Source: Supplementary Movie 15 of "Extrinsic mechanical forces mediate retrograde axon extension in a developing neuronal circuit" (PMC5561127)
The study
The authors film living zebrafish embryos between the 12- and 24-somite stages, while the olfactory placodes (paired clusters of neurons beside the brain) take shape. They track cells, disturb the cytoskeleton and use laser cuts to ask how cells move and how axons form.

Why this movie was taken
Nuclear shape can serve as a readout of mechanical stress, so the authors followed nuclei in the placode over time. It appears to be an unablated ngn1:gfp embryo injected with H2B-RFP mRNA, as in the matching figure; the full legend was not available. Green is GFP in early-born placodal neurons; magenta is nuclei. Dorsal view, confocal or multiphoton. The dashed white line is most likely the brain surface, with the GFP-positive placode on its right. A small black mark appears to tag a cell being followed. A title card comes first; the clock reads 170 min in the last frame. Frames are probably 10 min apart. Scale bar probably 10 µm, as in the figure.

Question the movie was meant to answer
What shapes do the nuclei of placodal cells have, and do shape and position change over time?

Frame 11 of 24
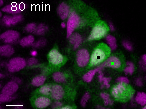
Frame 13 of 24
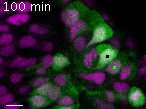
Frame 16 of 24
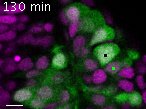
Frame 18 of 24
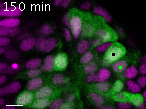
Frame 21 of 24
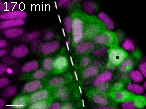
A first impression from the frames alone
An ngn1-negative nucleus runs medially along a dark corridor that already existed. Seen: a thin GFP-free crescent separates the two neurons from about 90–100 min. A flattened ngn1-negative nucleus at its lateral part (120–130 min) then slides inward by about 7 µm by 170 min, widening to a wedge and flattening again, while the adjacent neuron moves outward. The dark strip reaches medially before the nucleus does. Inference: rather than a cell squeezing into newly freed space, the nucleus may be moving inside an already elongated unlabelled cell, a counter-current nucleokinesis. Unlabelled cells might serve as counterflow or as a sliding substrate for the lateral movement of neurons.

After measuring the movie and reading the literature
Unlabelled nucleus slips inward, then rejoins the outward flow
In the forming fish nose, one nucleus without the neuron marker slid about 7 µm toward the brain between two bright neurons, mostly into space they had just left, and later appeared to turn round and move outward like its neighbours.

Two tests that the corridor idea needs could not be run: no movie here labels the membrane of the unlabelled cell, and nothing perturbs it. One test came out against a general version: none of 18 GFP-negative automatic tracks in Movies 15 and 16 moved inward by more than 3 px net, though the tracker also missed the event itself. What follows is one nucleus in one embryo.

As early olfactory neurons leave the brain surface, something must take the room they leave. The first reader saw an unlabelled nucleus slide inward between two neurons and proposed that it ran along its own elongated cell.

The slide is real. From 110 to 170 min the nucleus moves about 14 px medially while the brain shifts under 1 px sideways. Movie 3 turns out to show the same embryo at the same times, often in other Z-planes. At 120 and 130 min, when Movie 15 nearly loses the nucleus, it is plainly there: one nucleus, not several. Movie 3 also shows that the scale bar is 10 µm, not the legend's 5 µm. The inward run is 6.7-7.4 µm in an hour; the neuron moves out about 5.8 µm. The nucleus narrows in the cleft in both planes, but its second flattening at 170 min is a grazing section.

The corridor is only partly there. A dark cleft exists from 90 min, and its medial end precedes the nucleus consistently at 3 of 9 time points, by about 1-5 µm; at the others the lead is absent or depends on threshold. Most of the wedge the nucleus fills at 150-170 min was bright neuron at 130 min: 79-100%, or 57-93% after drift correction. Other planes agree for 160-170 min, but at 150 min the strongest correction gives only 38-45% vacated and 32-35% already dark, and the 140 min wedge was 44% vacated. So movement into freed space, which the first reader set aside, explains most of the run, and a pre-extended cell may explain its start.

Followed further, the nucleus plateaus and then moves outward past its starting point by 310 min, still GFP-negative. The late links are less sure.

I infer a transient exchange of neighbours, perhaps passive. The paper reports local neighbour exchange (Supplementary Fig. 5) and shows this field in Fig. 8 without marking the nucleus; I found no description of the inward slide. What is new is a well-resolved single example. The authors' full stacks, with all GFP-negative nuclei tracked in 3D, would show how often it happens.

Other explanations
1) Nucleokinesis inside an already elongated unlabelled cell (first reader's reading), about 30%. For: cleft from 90 min; lead of about 1-5 µm at 90, 110 and 140 min; nucleus squeezes through a gap narrower than itself. Against: no lead at 6 of 9 time points, channel not continuous at 100 min (green 44-54 mid-strip), most final space not dark beforehand. The deciding test, a membrane label in this cell, does not exist in these movies. It is not exclusive of the best explanation.
2) Cleft is extracellular or several cells. Blur between two very bright cells hides anything below about 2-3 px (1-1.7 µm), so this stays open for the cleft before 140 min; as the whole account about 5%, since a nucleus fills it.
3) Different nuclei entering the plane: under 5%, by the second plane at 120 and 130 min.
4) Stage drift: excluded mediolaterally (under 1 px against 14 px); it explains part of the posterior shift after 140 min.
5) Unlabelled cells as a general counterflow or sliding substrate: no support. 0 of 18 GFP-negative automatic tracks (10 in Movie 15, 8 in Movie 16) are net inward by more than 3 px, while two weakly GFP-positive Movie 15 tracks are (-5.8 and -3.6 px). Caveat: the tracker missed the event itself. No perturbation.

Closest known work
Nearest: PMC5561127 (source; passages and figures opened). Same embryo type, same field; reports outward movement and local intermixing. Left as new: one resolved example of a GFP-negative nucleus passing inward between two departing neurons.
PMC11666240 (passages): tracks GFP+ placode nuclei in mutants and controls; its 'inward' is whole placodes in mutants.
PMC5749950 (passages): backtracks reporter-negative olfactory nuclei to the preplacodal ectoderm; origin, not local sliding.
PMC5476427 (passages): neurog1-positive cells ingress into the otic placode; different placode, opposite label.
PMC7538155 (passages): crowding-driven nuclear drift in zebrafish retina; same general idea of passive nuclear displacement, different tissue.
PMC13478634 (search listing only, not opened): later skin orifice.

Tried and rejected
Automatic tracking in Movies 15 and 16 to give a frequency: too fragmentary, missed the known event. The legend's 5 µm bar: rejected by Movie 3. My first statement that the flattening is 'largely' a grazing section: withdrawn, since the second plane is also elongated at 120-130 min; only the 170 min flattening is a section effect. My first statement that the corridor lead occurs at 130-140 min: corrected by the threshold series to 90, 110 and 140 min. Cleft width: not measurable through blur. The mitosis medial to the neuron as source of the nucleus: rejected, its plates are at x about 91-94 and the nucleus comes from x about 113. First drift script failed, rerun in a check.

